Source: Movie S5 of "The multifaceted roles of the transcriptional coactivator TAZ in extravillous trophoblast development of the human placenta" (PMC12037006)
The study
The authors examine what the HIPPO-pathway coactivator TAZ does in trophoblasts, the epithelial cells of the human placenta, using primary cells, stem cells, organoids, choriocarcinoma cells and villous explants. They lower TAZ with siRNA, knockout or a chemical inhibitor.

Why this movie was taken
It shows another primary cell type for comparison with movies of purified extravillous trophoblasts (EVTs). The cells are villous cytotrophoblasts (CTBs) purified from first-trimester human placenta, plated on fibronectin and transfected with GFP plasmids; the caption mentions no siRNA. Green is GFP, marking the transfected cells; it is not a reporter of TAZ or of cell identity. Grey is the transmitted-light image, which also shows cells without GFP. Single panel, filmed on a Lionheart FX automated microscope starting one day after seeding and transfection. The printed clock (h:min) runs from 0:00 to 44:15. The frame interval is not stated. Scale bar 200 µm.

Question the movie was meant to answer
How do GFP-labelled villous CTBs behave over about 44 h in culture, in their movement, their shape and size, and their relation to neighbouring cells?

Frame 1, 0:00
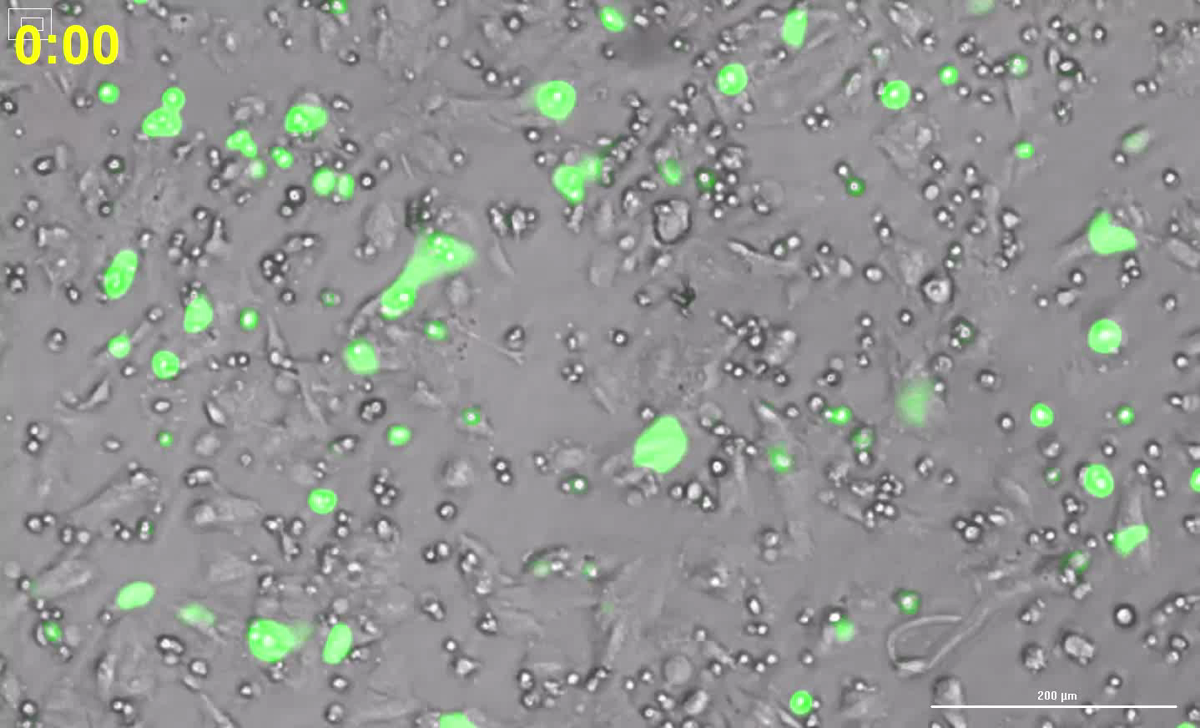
Villous cytotrophoblasts are the mononuclear epithelial progenitors of the placenta. In the villus they sit on a basement membrane beneath the syncytiotrophoblast and renew it by fusing into it; in column regions, related cells leave the villus as invasive EVTs. Here they have been isolated from that architecture and offered fibronectin, a matrix their integrins can grip. The movie asks whether, without TAZ being targeted, they crawl, spread, aggregate or fuse. GFP reports only that a cell took up and expresses the plasmid, but as it presumably fills the cytoplasm it outlines cell shape, and could pass to an unlabelled partner upon fusion.

One day after plating, the culture is sparse and uneven in its attachment. Many labelled cells are still compact and round, roughly 15–30 µm across, so they have adhered weakly or not spread. Others have engaged the matrix: one is broad and about 45 µm wide, and an elongated pair is joined by a labelled bridge, which could be close contact, incomplete division or early fusion. Thin, flattened unlabelled cells lie between them. The many small refractile bodies, about 10 µm, are probably dead cells, fragments and residual blood cells from the preparation. Movement cannot be judged yet.

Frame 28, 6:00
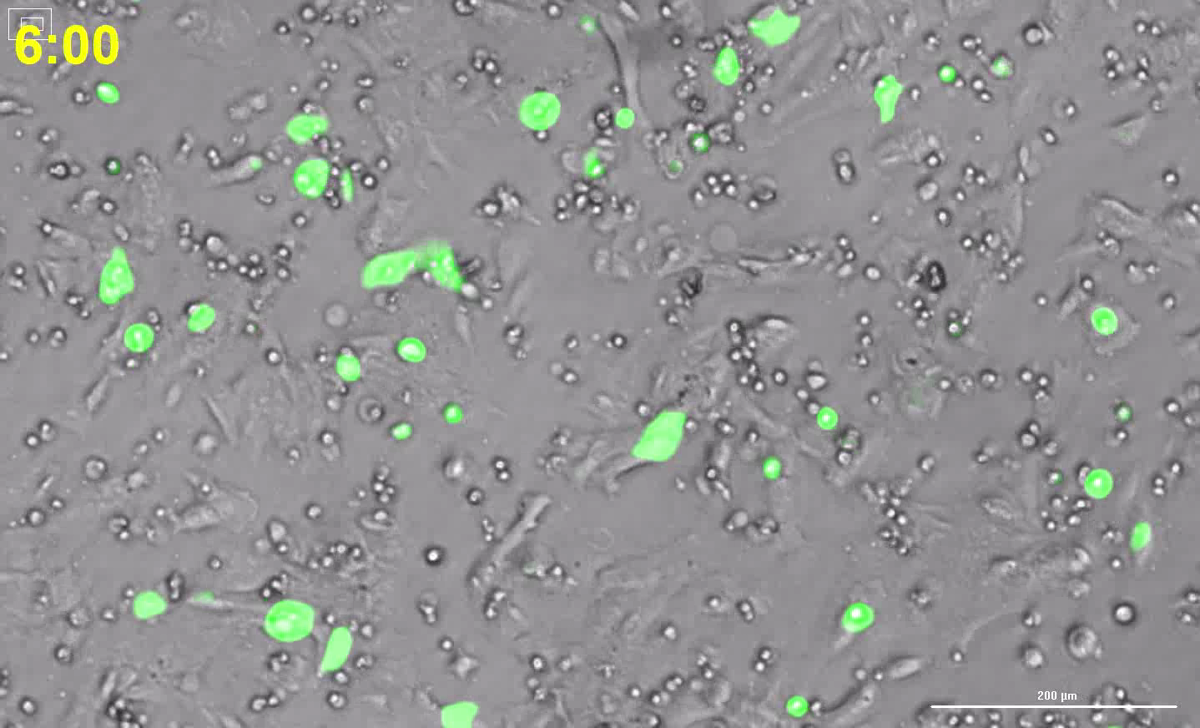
The attached cytotrophoblasts remodel their adhesions and shape far more than they travel. Labelled cells that can be followed end typically about 9 µm from where they began, and nearly all within 20 µm, less than a cell diameter in six hours. The large central cell stays put but turns from rounded to angular, and a round cell in the upper right becomes elongated and irregular after about 3:45, probably as integrin contacts let actin push its edge outward.

The bridged pair shortens into one compact mass by 1:30, then draws out again along a different axis, with a smooth lobe joined to a more granular one. The labelled parts stay connected, but this reversible pulling does not establish fusion.

Adhesion also fails: a well-spread cell on the right contracts by 3:00 and is gone by 3:45, suggesting detachment, perhaps through death. Labelled bodies fall from about 50 to about 32, mostly small ones, so the survivors increasingly represent the firmly attached population.

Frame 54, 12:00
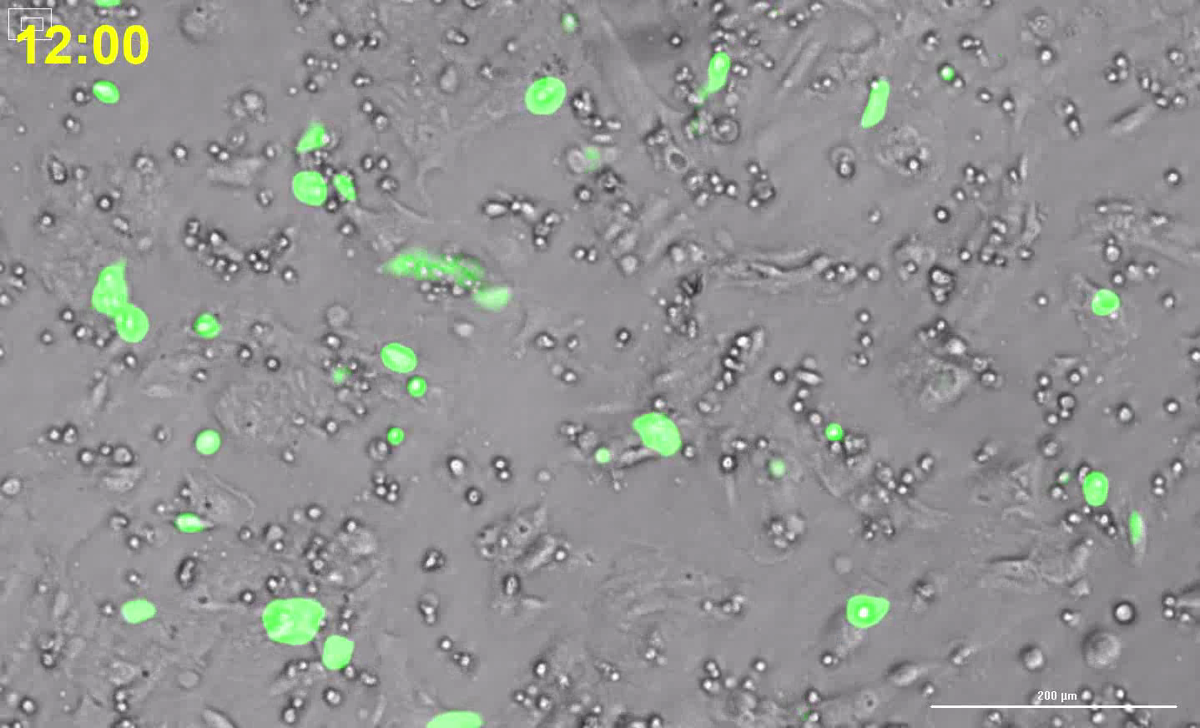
The cytotrophoblasts remain largely local, but some are now making new contacts. On the left, two labelled neighbours about 20 µm apart close most of that gap in one step by 6:45, hover 6–10 µm apart and touch by about 9:45. Their separate outlines persist at 12:00, so this is adhesion, probably cadherin-based, rather than demonstrated fusion. Attached cells keep reshaping: the large lower-left cell broadens to about 50 µm, while the upper-right one narrows into a smooth rod.

The bridged pair deteriorates. Between 7:30 and 9:00 its body turns dim, granular and blurred, and a smooth lobe later stands apart at one end. Damage or death with GFP loss, or partial lifting from the matrix, now seems likelier than stable fusion. A smaller cell nearby becomes two-lobed at 6:45, then fades to a remnant, which fits fragmentation better than division. A well-attached cell at the top also disappears after 10:30.

Label is gained too: a previously unlabelled round cell on the left brightens in place from 7:30 and an oval one below it from about 11:15, probably late plasmid expression, so the labelled population is not simply shrinking to early survivors.

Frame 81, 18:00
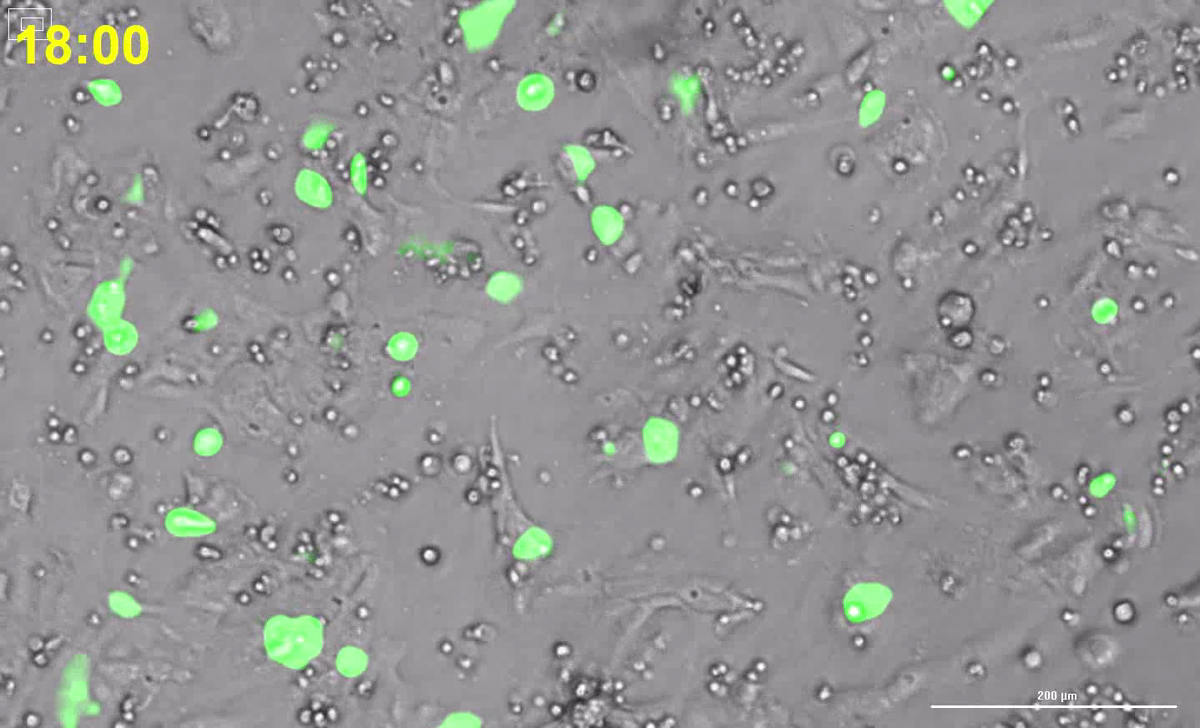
The labelled cytotrophoblasts touch and part again without visibly merging, and most still reshape in place. In the left-centre field, a roughly 25 µm cell and a smaller one meet by about 13:30, stay joined at a narrow neck through 16:30, then stand about 10 µm apart at 18:00. That is weak, reversible adhesion. The pair at far left stays in contact with two distinct outlines, while its upper cell extends a thin process.

The bridged structure now separates into two fates: its granular body fades almost completely, probably dying, while the smooth lobe rounds into a bright, compact cell. This further weakens the fusion reading.

Label also begins to appear in broad, flat areas. At the top edge a faint patch at 15:45 becomes a solid, flat one roughly 40 µm wide by 18:00, another enters view farther along that edge, and a hazy one arises in the lower-left corner from 17:15. These may be late-expressing spread cells or the first fusions, and the top ones could extend from cells out of view. A compact cell brightens after 14:15 at the base of a long spindle-shaped cell. GFP does not fill the spindle, so these are probably two cells; the spindle's identity is uncertain, possibly stromal.

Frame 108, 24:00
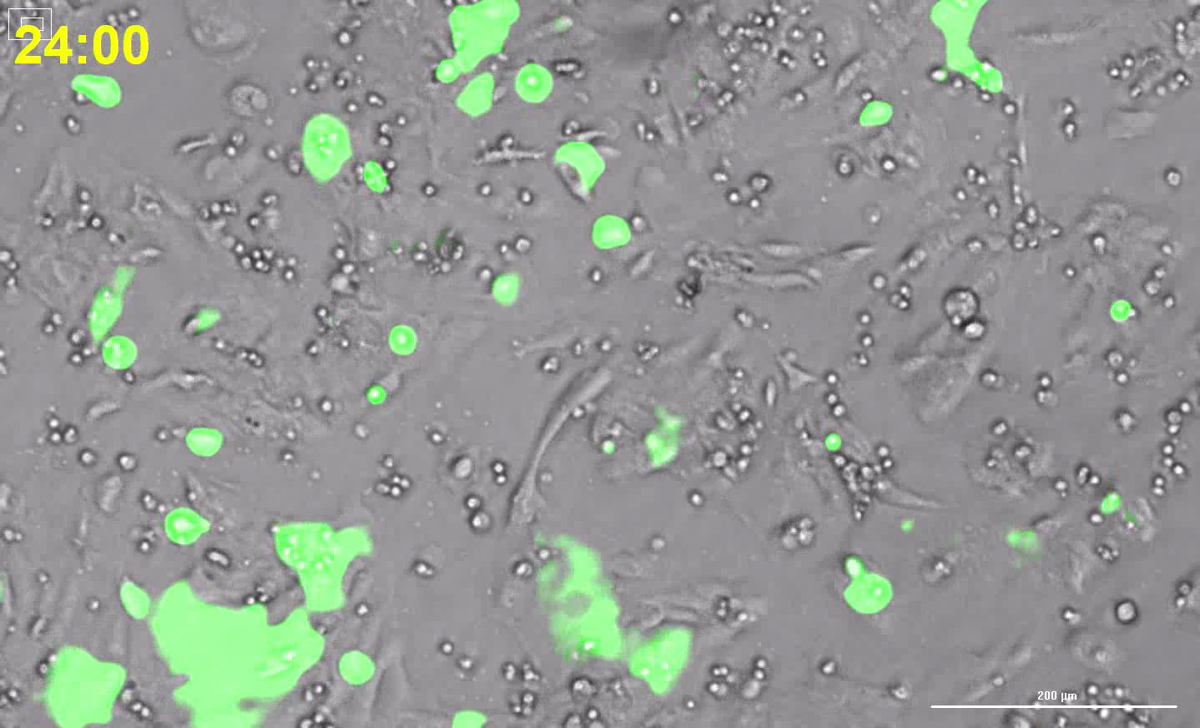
The strongest evidence so far for syncytium formation appears here: the large lower-left cytotrophoblast, stable at about 50 µm through 18:45, is continuous with a labelled territory about 130 µm across by 19:30, still dim at its far margin, and about 145 µm by 20:15, after which it steadies. Labelled area rises nearly fivefold in 45 min, far faster than earlier spreading, so its membrane probably opened to already flattened, unlabelled neighbours and GFP entered them. First-trimester villous CTBs fuse spontaneously in vitro (PMC9106601); without nuclear or membrane markers, rapid spreading remains possible.

Just above it, a faint patch fills out to about 70 µm by 21:00 and meets the large territory at a narrow neck by 24:00. Near the bottom centre, flat territory brightens gradually from 21:00. Either could be GFP entering by fusion or late expression.

Contact and label are also lost. The far-left pair parts by 20:15 and stays 5–9 µm apart until about 24:00, so hours of adhesion did not commit it to fuse. The labelled cell beside the spindle shrinks to a speck by 19:30 while the spindle moves on without GFP, the central angular cell turns dim and ragged, and a compact lower-right cell bright at 23:15 drops to a faint spot at 24:00. Death, detachment, or dilution of GFP into a larger unlabelled partner could explain these losses.

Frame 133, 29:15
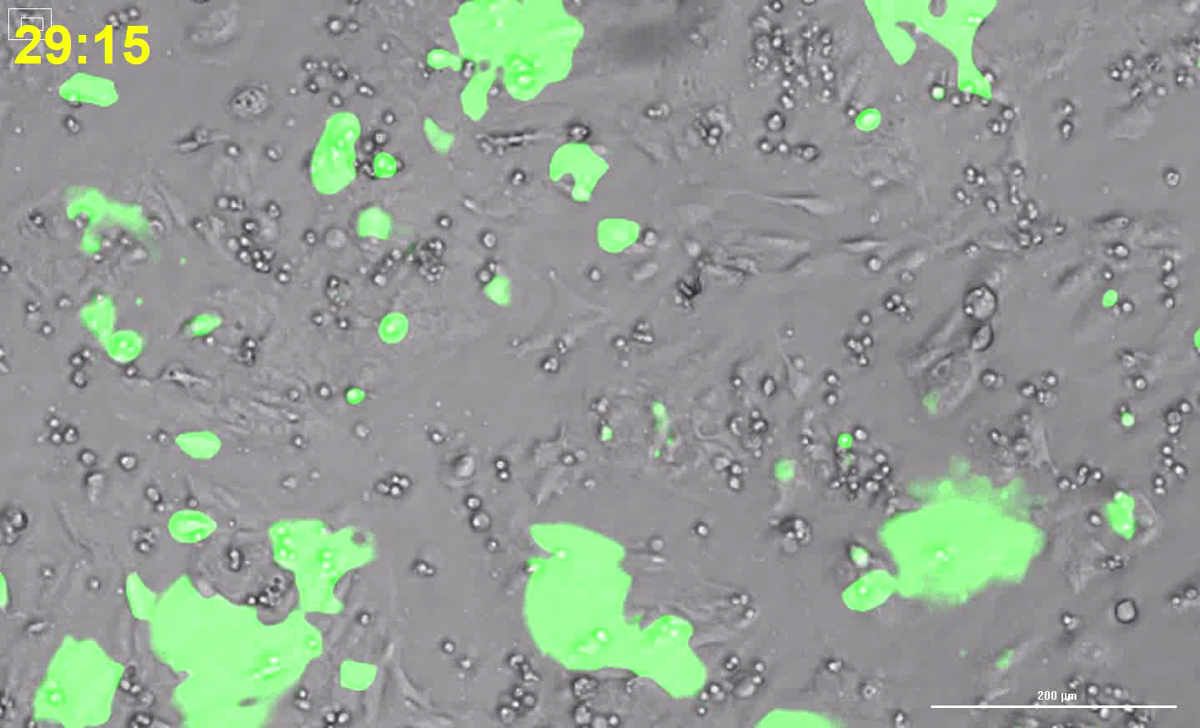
The cytotrophoblasts are increasingly organised into large, stationary, syncytium-like territories. Near the top, a labelled mass and a separate round cell are distinct at 24:45; faint label appears between and beside them at 25:30, and by 26:15 one territory covers both, about 120 µm across by 27:00. That quick step suggests fusion with flat, unlabelled partners, although the round cell, still a bright body inside the outline, could simply be overlain.

At lower right, the compact cell that dimmed at 24:00 now lies at one end of a speckled haze about 100 µm long, with a second small spot at the other end. The haze brightens over hours to a territory of about 130 µm. GFP should cross that distance within minutes, so loss of a bright cell followed by slow filling fits fusion that diluted its GFP through a large unlabelled partner, then continuing synthesis. Death of that cell over a late-expressing syncytium is not excluded. A neighbouring labelled cell elongates and touches the territory without visibly merging.

The bottom-centre territory fills evenly by 25:30, the lower-left one barely changes, and at far left the parted pair regains contact by 24:45 beneath a speckled arch that appears from about 26:15. The central angular cell loses its GFP by 26:15, leaving granular remnants, by death or dilution. The spindle shortens but persists unlabelled.

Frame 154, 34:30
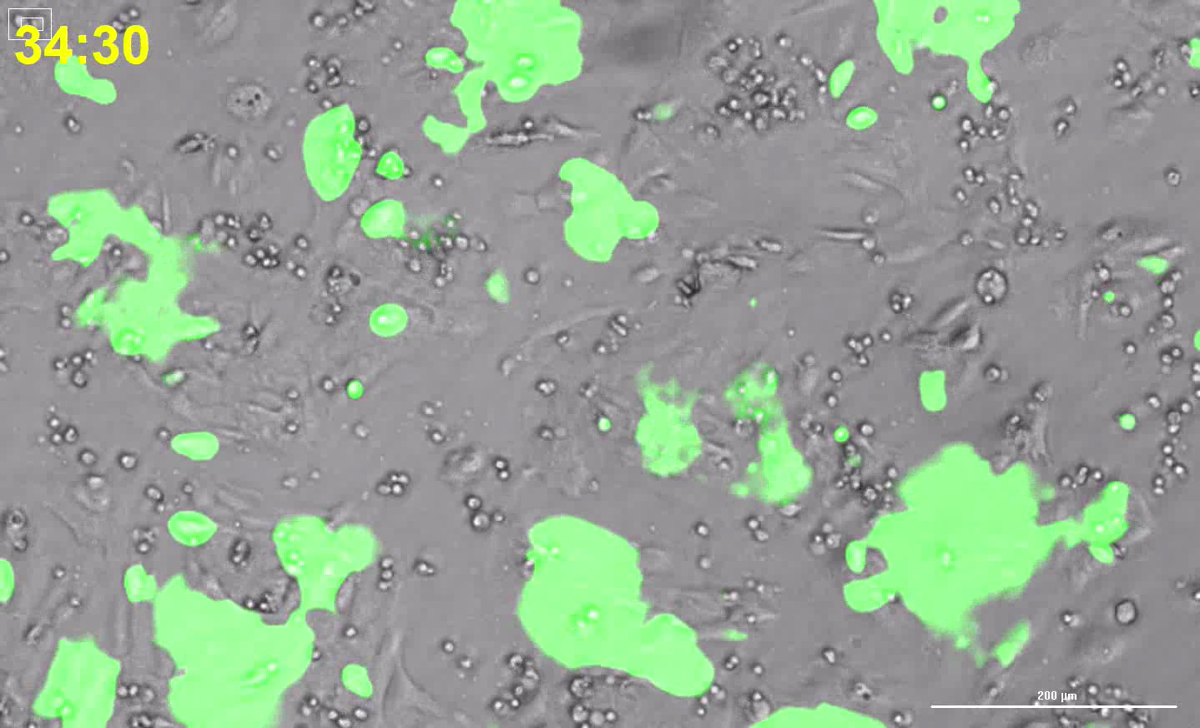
Fusion-like merging now spreads to several groups of cytotrophoblasts, adding to the syncytium-like territories while settled ones at lower left and bottom centre barely change. At far left, the pair that parted and re-met joins a small neighbour by 31:30; the gap to the labelled arch above fills gradually until one territory about 140 µm long spans both from about 33:00. The round cell's outline remains visible inside it, so it may partly be overlain.

In the upper centre, two cells separate at 33:00 are covered by one lobed mass at 33:45, and their labelled area jumps from about 1,700 to 4,100 µm² in that single 45-min step. That exceeds both cells together, so a flat, unlabelled partner was probably recruited, or a cell spread abruptly. Whether the round cell at its margin also merged is unclear, because the saturated GFP overlay could hide a border.

The lower-right territory gains a narrow bridge to the cell on its right and loses its visible boundary with the attached neighbour, consistent with further recruitment.

Centrally, the angular cell's remnants and a separate nearby cell labelled since about 27:00 grow into two speckled patches over about four hours, probably through GFP synthesis in flat cells or new syncytium. Debris lying over a late-expressing cell, or GFP refilling after dilution by fusion, could both explain its return. Several isolated oval cells stay put and unfused, so the response is uneven.

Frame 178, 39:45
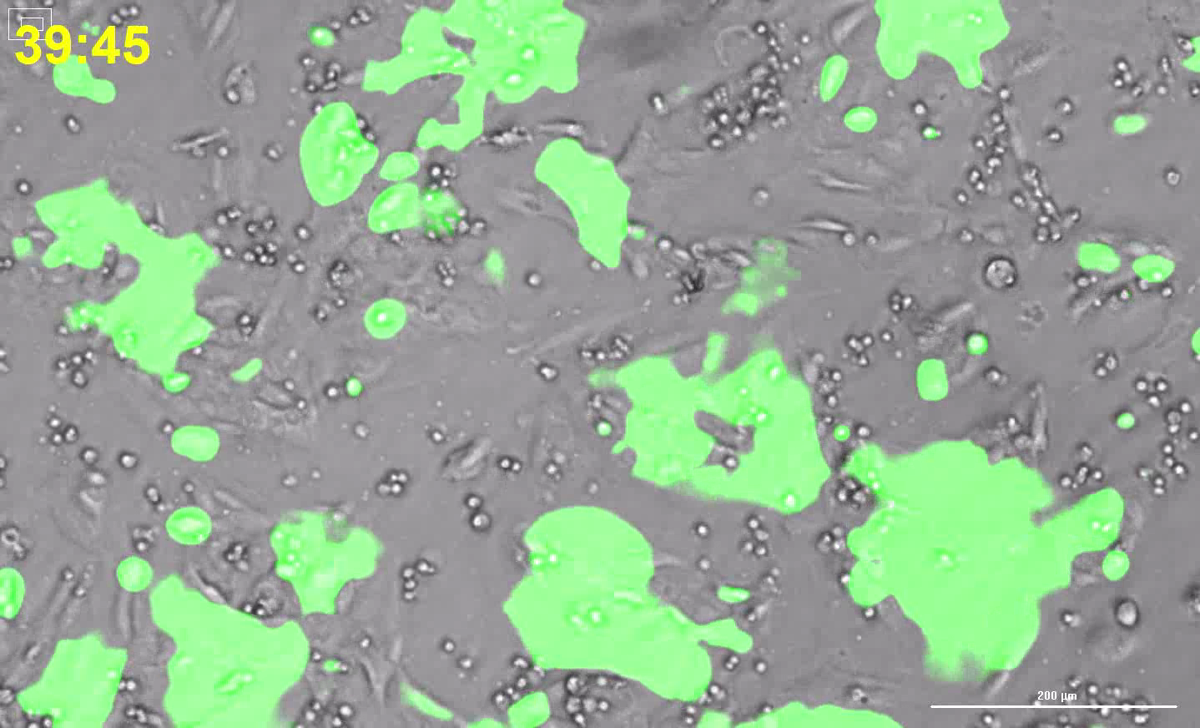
The cytotrophoblasts keep building large shared territories, though not every contact lasts. The two central speckled patches connect along their lower edge by about 36:00, then along the upper edge, and form one ring-like territory, roughly 180 µm across by 39:45, around a gap holding unlabelled cells. Its gradual filling fits GFP synthesis in an existing syncytium or flat cells as well as fresh fusion.

The lower-right territory fills its ragged margin and closes the gap between its left lobes, but stays separate from the central one. The top territory gains an arm about 60 µm long between 37:30 and 39:00, mostly in the last 45 min, a quicker step suggesting recruitment of a flat partner or rapid spreading.

In the upper centre, the round cell beside the lobed mass stands apart by 39:00 and is only a speck at 39:45, so its part in the merger was probably adhesion, followed by detachment or death. The mass itself keeps its enlarged area, so the abrupt gain at 33:45 was lasting, as expected if a flat partner had fused. At lower left, a narrow link between labelled areas also breaks. Isolated oval cells remain in place.

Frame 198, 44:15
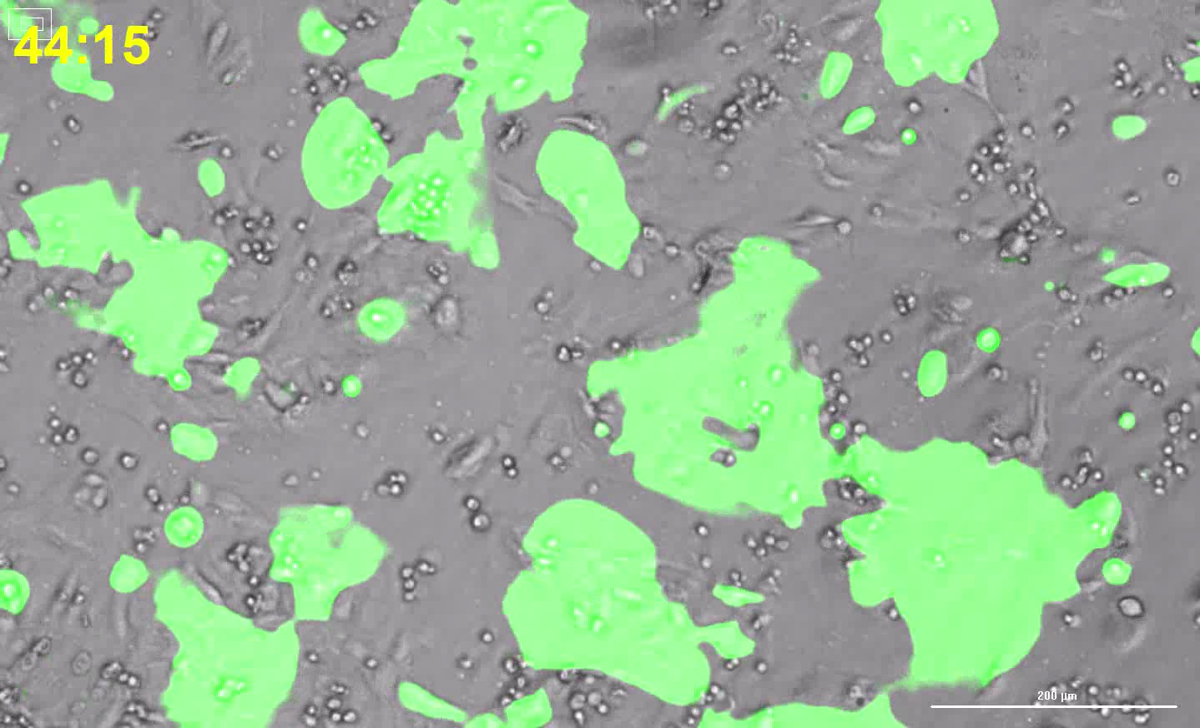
The cytotrophoblasts end the movie still consolidating shared territories, while one large territory fails. The faint patch above the central ring brightens, joins it by about 42:00 and fills in by 44:15, leaving one syncytium-like territory about 235 µm long. Its gradual brightening fits continuing GFP synthesis as well as fusion. Its edge also meets the lower-right territory from about 42:00, but only at a narrow contact, so a shared cytoplasm is not shown.

In the upper centre, rounded cells beside a beaded one stay distinct until about 42:45, then blend into one sheet joined to the top territory's arm by 43:30. It reaches a small labelled neighbour by 44:15, probably through fusion or spreading onto it.

At the lower-left corner, a flat territory about 90 µm wide holds until 42:00, retracts to little more than half its area by 42:45 and is all but gone by 43:30. So quick a collapse suggests death or detachment, and spreading does not guarantee survival. Overall, these CTBs migrate little; they spread, adhere and probably fuse, though isolated oval cells persist.

